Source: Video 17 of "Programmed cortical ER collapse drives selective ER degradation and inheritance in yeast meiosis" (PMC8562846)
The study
The authors film diploid budding yeast (Saccharomyces cerevisiae, SK1 strain) placed in sporulation medium, to follow the endoplasmic reticulum (ER) through meiosis and spore formation and to test which factors affect its arrangement.

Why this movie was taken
It tests an artificial link between ER and plasma membrane. The cells carry Pil1, a plasma membrane protein, fused to an anti-GFP nanobody meant to hold GFP-tagged proteins at the cell edge. Green is GFP-Scs2, an ER membrane protein that is one of the natural ER-plasma membrane tethers. Magenta is mCherry-HDEL, which marks the ER lumen. Video 16 is the matching movie without the Pil1 nanobody. Wide-field fluorescence, single merged panel, 30°C, deconvolved; the related figure panel is a maximum projection of three central z slices (probably the same here). One frame every 20 min according to the video caption (the figure legend says 10 min), printed clock 00:00 to 13:20 (h:min) from the start of the movie. Scale bar 2 µm. There is no chromosome or spore membrane marker.

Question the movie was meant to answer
With the artificial tether present, where are GFP-Scs2 and the ER lumen marker found over the course of meiosis, and do the two behave alike?

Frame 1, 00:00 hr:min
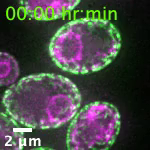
In budding yeast the ER is one continuous membrane system: the nuclear envelope, the cortical ER lying beneath the plasma membrane, and a few strands joining them. Scs2, a tail-anchored VAP protein, spans the ER membrane and helps hold cortical ER to the plasma membrane, together with Ist2 and the tricalbins. In sporulation, the nucleus divides twice without its envelope breaking down, and four spores form inside the mother cell, so the ER has to be divided between spores and discarded cytoplasm. The Pil1-nanobody should capture GFP-Scs2 at eisosomes, the stable Pil1-coated furrows of the plasma membrane, and so test whether an added bond keeps ER at the cortex.

The cells now appear to be before the nuclear divisions: where the envelope is clear, mCherry-HDEL outlines one round nucleus per cell. HDEL also fills cortical ER and some internal membrane. GFP-Scs2 is concentrated in patches along the cell edge, many overlapping HDEL, and is scarce on the nuclear envelope, where Scs2 is normally also found. That fits capture by the nanobody, and the patchiness probably reflects eisosomes, though cortical ER is itself discontinuous. One small cell at the edge of the field has little GFP-Scs2 but still shows both nuclear and cortical HDEL.

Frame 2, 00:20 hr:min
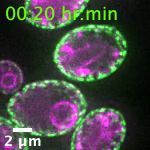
One cell has reorganised its internal ER and nuclear envelope while GFP-Scs2 stayed at the cell edge. In the large cell that had a thick-walled nucleus at one end, the round HDEL outline is gone. Two roughly parallel HDEL lines now run obliquely through the cell interior, with bright HDEL clumps near the cortex. Yeast keeps its envelope intact during meiosis, so the lines are probably the sides of a nucleus being stretched by an elongating spindle, perhaps in anaphase I. Without a chromosome marker, ER strands or a shifted focal plane remain possible. The clumps suggest that ER has bundled together, but their cause is unclear.

GFP-Scs2 still forms a patchy, nearly continuous rim in this cell and does not follow HDEL into the lines or clumps, as expected if the nanobody holds it.

The neighbouring large cell keeps one round nucleus, now more sharply outlined, so the cells are not synchronous.

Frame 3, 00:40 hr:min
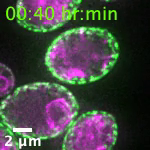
The dividing cell's internal ER has rearranged again within 20 minutes, while its cortical GFP-Scs2 has barely changed. The two oblique HDEL lines are gone, leaving diffuse internal HDEL, a large mass near one side of the cortex and a weaker one at the end of the cell. A stretched anaphase nucleus would be short-lived, so the loss fits that reading, but no pair of daughter nuclei is visible to confirm it.

The two markers now differ more clearly in this cell. GFP-Scs2 still studs the whole edge, yet many of its patches have little HDEL beside them, and the HDEL mass lacks matching GFP-Scs2. Probably the nanobody holds Scs2 in cortical membrane with little lumen, while much of the connected ER gathers elsewhere.

In the neighbouring cell, the nucleus has gone from round to angular, with HDEL thickened at two corners. Spindle forces or prophase chromosome movements could deform the envelope this way; it has not visibly divided.

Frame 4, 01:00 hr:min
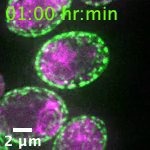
The cell that rearranged first is still remodelling its ER lumen, and the split between the two markers is now strongest at one end. The compact HDEL mass beside the cortex is gone, and HDEL is spread through one half of the cell as a broad, mottled mass. The other half holds very little, and a vacuole may fill that space. GFP-Scs2 still rims the whole cell, including the HDEL-poor end, where some spots lie slightly inward of the edge, perhaps cortex seen obliquely in the projection. The nanobody probably keeps Scs2-bearing membrane at the cortex while most of the lumen gathers elsewhere. No nuclear outline is clear, so the meiotic stage stays uncertain.

In the neighbouring cell, the nucleus looks rounder again, with HDEL thickened beside it, most strongly at one corner. It has not divided, so the angular shape was a reversible deformation, while ER seems to be collecting around the envelope.

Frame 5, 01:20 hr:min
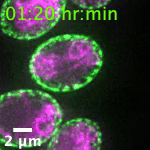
The cell that rearranged first now has its ER lumen in two separate regions at opposite ends, as expected if its nucleus has been drawn apart along the long axis. HDEL forms a mottled mass at one end. At the other it outlines a small ring, probably a nuclear envelope, with more ER beside it, and a faint oblique strand runs between the two regions. Only one ring is clear, so a finished division is not shown. The HDEL-poor half described at 01:00 was probably partly a focal effect: the inward GFP-Scs2 spots there have resolved into a thin rim, so the plane now lies nearer mid-cell.

GFP-Scs2 still rims the whole cortex, including long stretches with little HDEL, and barely marks the ring. The markers therefore remain separated, consistent with capture by the nanobody.

In the neighbouring cell, HDEL outlines a smaller ring, with the thick HDEL beside it extending along the cortex. This could be an elongating nucleus or ER gathered against it.

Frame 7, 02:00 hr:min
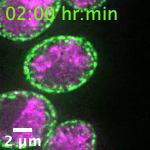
The first-rearranging cell has now drawn much of its ER lumen off the cortex and into its interior, while the tether keeps Scs2 in place. By 02:00 the cortical band holds roughly 40% less HDEL than at 00:00 and the deeper cytoplasm about 20% more, yet cortical GFP-Scs2 has changed by less than 5%. The ER therefore collapses inward even though one of its membrane proteins is pinned at the cell edge.

The interior HDEL also breaks up, as expected if the nuclear envelope is passing through meiosis II. It first stayed in two regions at opposite ends, each with small dark centres, then became three or four clumps along one side, with a small ring near one end and a curved outline between clumps. These may be nuclei with associated ER, but they cannot be counted reliably. GFP-Scs2 does not enter them. Some finer spots just inside the rim overlap faint HDEL, so a little cortical lumen probably remains; a tilted view of the cortex could also produce them.

In the neighbouring large cell, HDEL elongated around a dark strip and then became a broad mass without a clear ring, which favours an elongating nucleus, possibly in meiosis I.

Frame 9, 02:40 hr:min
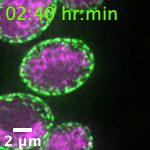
The cell that rearranged first has probably completed or nearly completed meiosis II. Its HDEL lobes sharpened by 02:20 into three small closed rings, roughly 1.3 µm across, plus a curved outline that may be a fourth, as expected for daughter nuclei still wrapped in their envelopes. This strengthens the earlier meiosis II reading. By 02:40 most rings have blurred into mottled HDEL along the same side of the cell; the nuclei may have left the focal plane, or ER may be regathering around them. Spore formation cannot be judged without a membrane marker.

GFP-Scs2 stays out of the rings and studs the whole cortex as discrete patches. A few overlap weak HDEL, so the tethered ER probably retains a little lumen.

In the neighbouring large cell, bulk HDEL has withdrawn toward one end beside an enlarging dark region, perhaps a vacuole. GFP-Scs2 remains along the vacated cortex; extra spots now lie inside the rim, either obliquely viewed cortex or Scs2-bearing membrane that has come loose.

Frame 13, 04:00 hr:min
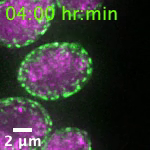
The cell that rearranged first seems to have passed its fast phase. For 80 minutes its HDEL has stayed in lobes along one side and toward both ends, with no new division figure. At 03:20 the lobes sharpened, with a curved HDEL strand between two of them, then turned mottled again as the focus shifted. They are probably daughter nuclei plus ER, perhaps now in forming spores, though no marker shows spores.

GFP-Scs2 remains at the cortex and out of the lobes. One long patch has kept its place throughout, as expected for an anchor on stable eisosomes. The inner spots nearly vanished at 03:20 in both large cells and then returned, so they are mostly obliquely viewed cortex, not loosened membrane as I suggested for the neighbour.

In that neighbour, HDEL near the cortex condensed into a ring about 1.2 µm across by 03:40, then dispersed or left focus by 04:00. Its size suggests a daughter nucleus, so this cell may be following the same course later.

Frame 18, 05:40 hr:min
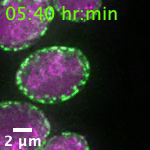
The cell that rearranged first is holding a settled, post-meiotic-looking arrangement of nuclei. HDEL resolves into small rings at 04:20, 05:00 and 05:40, in nearly the same places: one toward one end, one or two side by side in the middle, and a fainter one at the opposite end. That fits three or four daughter nuclei parked along one side and not dividing again. They were probably there throughout, so the mottled intervals are mostly focal, and the regathering of ER I offered at 02:40 is less likely. Spores may be forming around them, but nothing here labels spore membranes.

GFP-Scs2 remains in cortical patches, the long one still in place, and does not outline the rings. A few patches overlap HDEL, mostly where a lobe nears the cortex, so the tether probably keeps some lumen-containing ER there while most of the visible lumen stays around the nuclei.

In the neighbouring cell, the bright HDEL body near the cortex is gone and HDEL remains gathered toward one end; GFP-Scs2 keeps its rim.

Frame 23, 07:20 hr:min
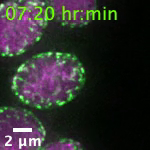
The first-rearranging cell keeps its nuclei parked for another hour while its cortical Scs2 thins into separate anchored patches. Three HDEL rings are distinct through 06:20 and 06:40, strengthening the post-meiotic reading, with no new division. The Scs2 patches hold their places and most of their brightness, but GFP-Scs2 between them has fallen by about 40% since 02:00, which uniform bleaching would not do. HDEL along the rim, though weak, now follows the patches more closely than before. Small pockets of ER probably survive where Pil1 anchors Scs2, while membrane between them is lost or drained.

A faint GFP-Scs2 arc also shows deeper in the cell from 06:00 and strengthens by 07:20, bordering a GFP-poor area. It grew while the nuclei were in focus, so it may be cytoplasm or ER squeezed between developing spores and the vacuole, or new spore membrane; without markers these cannot be separated. A short inward spur at one end was already present at 04:40 and 05:20, and by 07:20 inner spots increase in the neighbours too while the rings blur, so the spur and most inner patches are probably cortex seen obliquely.

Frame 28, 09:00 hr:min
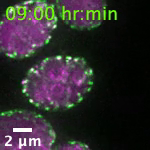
In the first-rearranging cell, ER lumen is building up in many compact pockets at the sites where Scs2 is anchored. From 07:40 to 08:20 the rim is a stable row of discrete GFP-Scs2 patches, and HDEL brightens at several of them, most at one end and along one side; by 09:00 many carry both markers. One adjacent large cell shows the same, while the patches of two others hold little HDEL, so this marks a cell's own stage. The tethered ER may be fragmenting into lumen-containing pieces.

At 08:40 HDEL puncta seem to fill the interior, but nearly all coincide with GFP-Scs2 spots and the rim dims in the same frame, so the plane has probably moved onto the face of the cortex. The cell's GFP signal drops by about 20% then and stays low at 09:00 while HDEL does not; a changed plane or early fading of GFP could explain that.

The faint inner GFP-Scs2 arc persists. By 09:00 it runs between rounded GFP-poor areas around nucleus-like HDEL rings, and a fourth ring has come into view. These are probably forming spores, without new division.

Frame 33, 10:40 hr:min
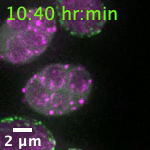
The first-rearranging cell has abruptly released its cortical Scs2 signal, most likely because the mother cell's vacuole has lysed. GFP-Scs2 patches were still bright at 09:20, but by 09:40 they were gone and a diffuse haze filled the cell. The GFP was mostly spread rather than lost: whole-cell signal fell only about 10% across that step, while the interior brightened by about a third. One adjacent large cell changed in the same 20 minutes while two others kept their rims, so bleaching cannot explain this.

In sporulating yeast, vacuolar lysis releases proteases that digest what lies outside the spores, and GFP resists them, so cleaved proteins leave free GFP (PMC6711709). Here that would cut GFP free of Scs2. Loss of the Pil1 anchor alone would instead leave Scs2 in ER membrane, which fits a smooth haze less well. The ER lumen does not vanish with it: HDEL puncta remain at the edge, several where dual-marked patches had been, and between nuclei.

HDEL still outlines about four nucleus-like regions, within rounded areas that largely exclude the haze. These are probably spores, whose membranes protect the contents.

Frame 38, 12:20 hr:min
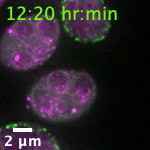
The first-rearranging cell is now in a slow, partial clearing phase: the ER remnants left outside the probable spores have lost their Scs2-bearing rim and are thinning out, while the ER inside persists. Bright HDEL puncta fall from about thirteen at 10:40 to a handful at 12:20, but fainter ones remain and the cell's total HDEL drops by only about 5%. Many puncta shift between frames, at 12:00 lining up briefly beside one rounded compartment, as expected of loose fragments in lysed cytoplasm. Others are lodged: two at one end stay put just beyond the haze, perhaps stuck to the old cell edge, and one on a long side keeps its place for more than an hour. The losses could be degradation, clumping or movement out of focus.

HDEL still marks about four regions, each within a rounded compartment with a faint outline, strengthening the spore reading. GFP-Scs2 never regains its rim, and its haze weakens by about 15%, as expected after irreversible breakdown. The adjacent lysed cell shows similar compartments, whereas two unlysed neighbours keep patchy GFP-Scs2 rims, so the tether itself remains effective until this late event.

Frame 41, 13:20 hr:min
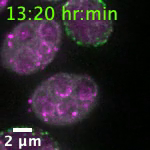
The lysed cells have settled into ascus-like arrangements: ER persists inside probable spores, while remnants outside linger. In the first-rearranging cell, HDEL keeps its four regions within rounded compartments. It sharpens into rings or arcs at 12:40 and 13:00, and by 13:20 forms a beaded crescent along one side of one compartment. This is probably nuclear envelope or ER inside the spore, though remnants pressed against the spore wall could look similar. The cell edge keeps the slight dip between two compartments that it has had since about 10:40, as expected if the mother cell is collapsing around its spores.

Clearance has slowed: the number of bright HDEL puncta no longer falls, and one between compartments holds its place all hour, so some remnants are lodged. In the adjacent lysed cell, puncta still shift.

GFP-Scs2 remains diffuse in both, while unlysed neighbours keep patchy rims, one dimmer at 13:20, perhaps through focus or bleaching. Overall, the tether held Scs2 at the cortex through the apparent divisions, while much of the lumen marker left the cortex and gathered around nuclei.

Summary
Yeast ER joins the nuclear envelope to cortical ER, and sporulation must divide it between spores and discarded cytoplasm. At 00:00, GFP-Scs2 rims the cells in patches, many overlapping mCherry-HDEL, which also outlines round nuclei. The best-followed cell then reorganises. Its nuclear outline is lost by 00:20, HDEL occupies two end regions at 01:20, and small rings, probably daughter nuclei, appear from 02:20. Over the first two hours cortical HDEL falls by roughly 40% while cortical GFP-Scs2 barely changes, as expected if ER collapses inward but Pil1-nanobody holds Scs2. Three or four nuclei then stay parked for hours. The rim thins into fixed, separate patches, and from about 07:40 HDEL builds up at many of them. Between 09:20 and 09:40 the patches vanish, leaving GFP as a haze and HDEL as puncta, probably because the mother-cell vacuole lysed. By 13:20, HDEL persists in about four rounded compartments, probably spores, while remnants linger outside. An adjacent cell follows the same late course, but other neighbours keep their rims.

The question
The movie largely answers this: the two markers part. GFP-Scs2 stays cortical through the apparent divisions (00:20–02:40) and until 09:20, and barely marks the nucleus-like rings. HDEL overlaps it at the cortex at 00:00, then mostly withdraws by 02:00. The tether therefore holds Scs2 without holding most of the lumen at the cortex. In Video 16, without the nanobody, GFP-Scs2 outlines the nuclear envelope strongly and follows the ER into the daughter rings, so its confinement here is due to the tether. The separation is incomplete: some patches keep weak HDEL, and many carry both markers by 09:00. Meiotic stages are inferred without a chromosome marker, mostly from one cell, with shifting focus.

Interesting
1. By 09:00, dual-marked rim patches make up about a third to a half of those in the two cells that later lose their rims, but fewer than a fifth in the persisting neighbours. Cortical ER may break into lumen-containing pieces before lysis. GFP may also fade early, since its total drops by a fifth at 08:40, though focus changed then. Low to moderate confidence. Test: add a vacuole membrane marker and an acid-tolerant tag on Scs2, and image every 2 minutes.

2. The near-continuous Scs2 rim at 00:00 becomes separate patches. Many keep their places while the signal between them falls by more than half, so loss of ER between anchors is likelier than eisosomes coalescing. Moderate confidence. Test: label Pil1 directly and image the cortex by TIRF or electron microscopy.

3. HDEL puncta persist for hours after rim loss, some fixed just beyond the haze at 13:20. They could be degradation-resistant ER lodged at the old cell edge, or indigestible mCherry. Low confidence. Test: compare protease mutants and ER membrane markers, with a cell-wall stain.

